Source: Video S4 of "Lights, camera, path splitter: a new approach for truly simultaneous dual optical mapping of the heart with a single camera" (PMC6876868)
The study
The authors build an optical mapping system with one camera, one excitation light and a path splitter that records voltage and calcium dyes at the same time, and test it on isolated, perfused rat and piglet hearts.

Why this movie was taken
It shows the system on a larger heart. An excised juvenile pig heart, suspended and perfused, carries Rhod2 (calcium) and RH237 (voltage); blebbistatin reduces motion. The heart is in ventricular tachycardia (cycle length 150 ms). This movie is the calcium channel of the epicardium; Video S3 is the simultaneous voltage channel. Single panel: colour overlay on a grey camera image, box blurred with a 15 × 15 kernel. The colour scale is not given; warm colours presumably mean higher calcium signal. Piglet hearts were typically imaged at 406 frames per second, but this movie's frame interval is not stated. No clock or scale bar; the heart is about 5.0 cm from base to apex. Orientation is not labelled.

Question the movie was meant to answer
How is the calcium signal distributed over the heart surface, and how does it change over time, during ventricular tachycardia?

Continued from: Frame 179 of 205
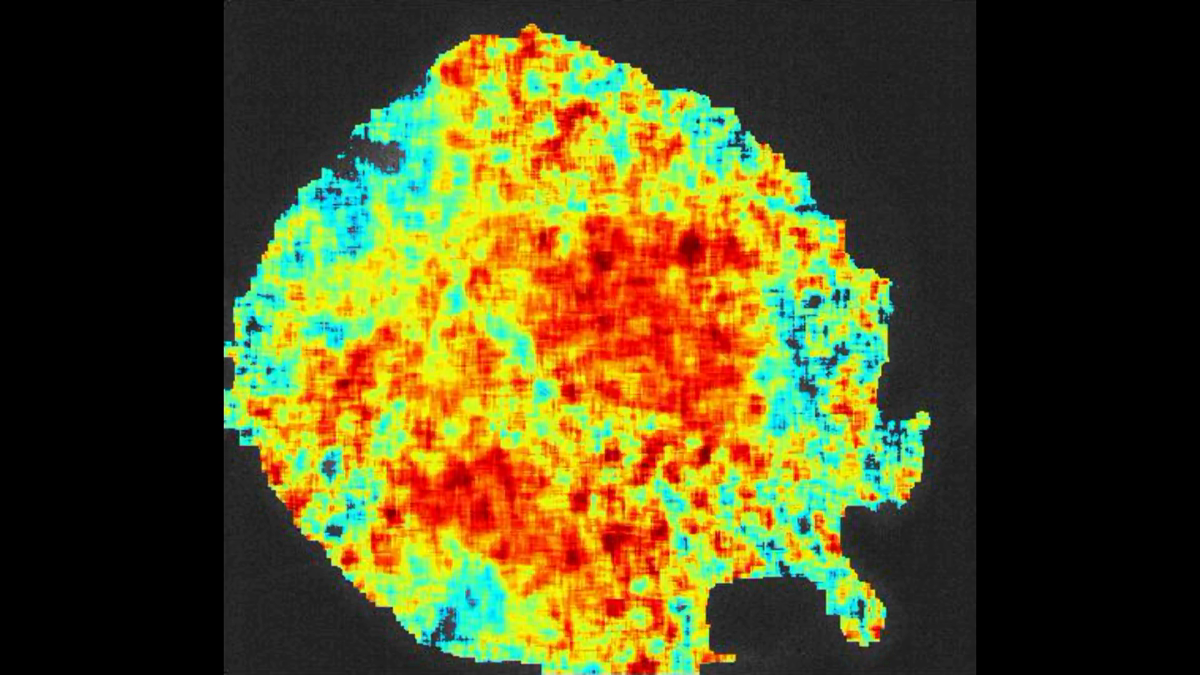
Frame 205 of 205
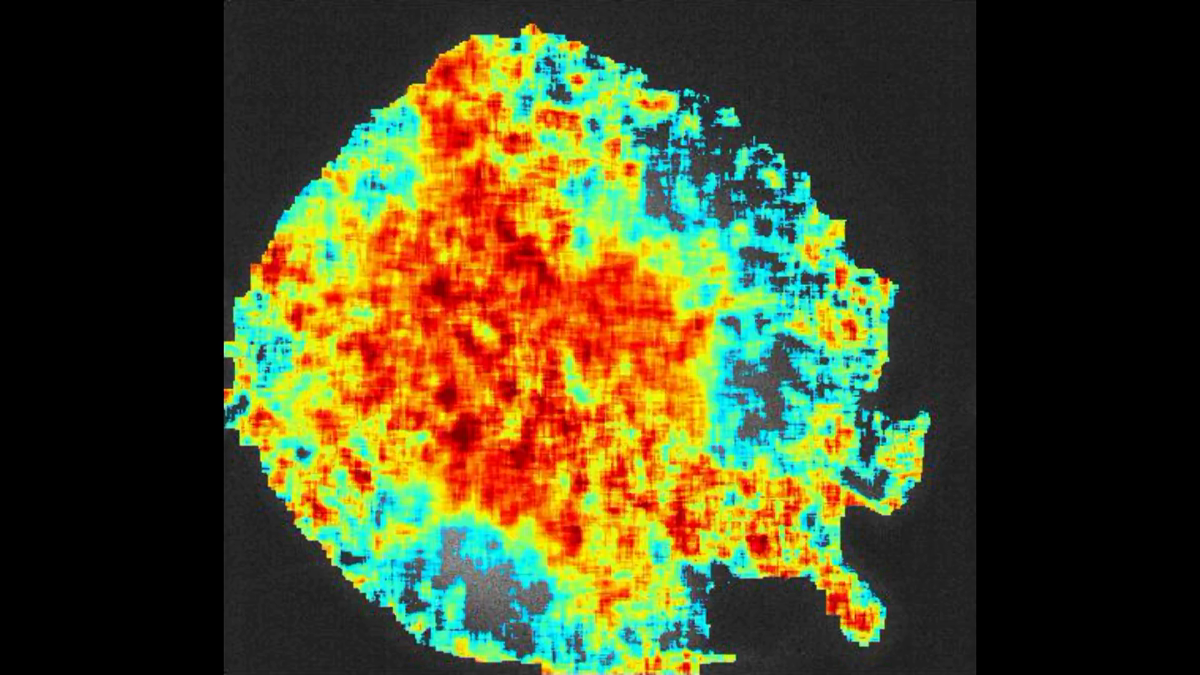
The ventricle ends the recording in the same tachycardia, caught mid-activation. Its calcium wave has crossed the centre and is already bending down beside the lower pocket, while that pocket and much of the far flank have not yet released; the origin margin is only starting to recover. This is about two frames earlier in the cycle than frame 179, two beats back. Frame 191, one beat earlier, looks nearly the same, so the path still holds and large alternans remains unlikely.

In this last beat, late cells were high at frame 195 and had largely recovered by 200, the far rim least clearly. The margin restarted around 197–198, about fourteen beats after the first onset, then the front spread through the first flank by 203 and the tongue by 204.

The lower pocket, last to activate, reached half of its rise at about frame 193. From there roughly four frames, some 40–50 ms, pass with no advancing front clearly visible before the margin fires again. Any re-entrant circuit must therefore complete its return through hidden or deeper muscle; a focus needs no return path. Mapping the opposite surface would help separate them.

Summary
Ventricular myocytes, coupled by gap junctions, pass each action potential to their neighbours. L-type calcium entry then triggers sarcoplasmic release, and SERCA and the sodium-calcium exchanger clear it; these molecular steps are known from other work, while Rhod2 shows only their net result.

The movie opens mid-cycle, with the far flank and lower border still high. From about frame 4, release starts at the upper margin of the first flank, spreads through it by frame 8, crosses the centre by 11 and fills the late pockets by about 13. The lower pocket fills about two frames after the border on either side of it, so fronts close on it and probably collide there. Recovery follows the same path, more slowly than the rise.

This sequence repeats every 13.9 frames, with onsets near frames 45, 87, 143 and 198, for nearly 15 cycles. Taking the stated 150 ms cycle, each frame is about 11 ms and the movie about 2.2 s. Crossing takes roughly 100 ms over a 3.5–4 cm straight path, or 0.3–0.4 m/s. Origin, path and signal level show no sustained drift, so release and reuptake probably stay balanced.

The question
Calcium is unevenly distributed because the ventricle is activated in sequence. High Rhod2 signal moves from the upper margin of the first flank through the centre, then to the far flank and lower border, while the first cells recover. Frames 4–15 show most of one cycle; frames 11 and 205 show nearly the same mid-activation pattern almost 14 beats apart, and 55 and 152 match in recovery.

The movie answers clearly for the relative pattern and its timing, but only partly overall. Without a calibrated scale it cannot give calcium concentration or true diastolic level. It also cannot identify the source: every wave enters at the visible edge, and although fronts bend around the lower pocket, no complete circuit is visible. The legend of the simultaneous voltage movie (Video S3) reports circus movement with wave collision, so the authors favour a circulating wave; the voltage channel shows the same order of activation. The calcium movie supports the collision better than the closed loop.

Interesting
1. Myocytes in a central tongue activate before pockets on either side (frames 77, 105, 147, 203–204). They reach half of their own rise about four frames, or 45 ms, earlier, and voltage shows the same lead, so leftover calcium does not explain it. A dark line, probably a coronary vessel, runs close to the tongue. Fibre direction or deeper muscle breaking through could be responsible. The repetition is secure; the cause is uncertain. Pacing from several sites and fibre imaging would test it.

2. The margin fires again while late cells still hold calcium (frames 88, 169–170), yet in each beat roughly 40–50 ms pass between the last visible activation and the next onset (for example frames 193–198). The circuit might close through hidden muscle, or a focus might fire. I am confident of the overlap and the gap, not the mechanism. Panoramic voltage mapping and entrainment pacing would help.

3. Consecutive beats look alike (frames 96 and 110, 191 and 205), and across twelve beats the median odd-even difference in displayed amplitude is below 1%, so sustained, widespread alternans is unlikely at about 400 beats per minute. Small local alternation is not excluded. Sarcoplasmic refilling may keep pace. Confidence is fairly high for the displayed signal, but normalisation could hide diastolic loading. Unnormalised traces, ratiometric calcium dye and faster pacing, with and without SERCA inhibition, would test it.

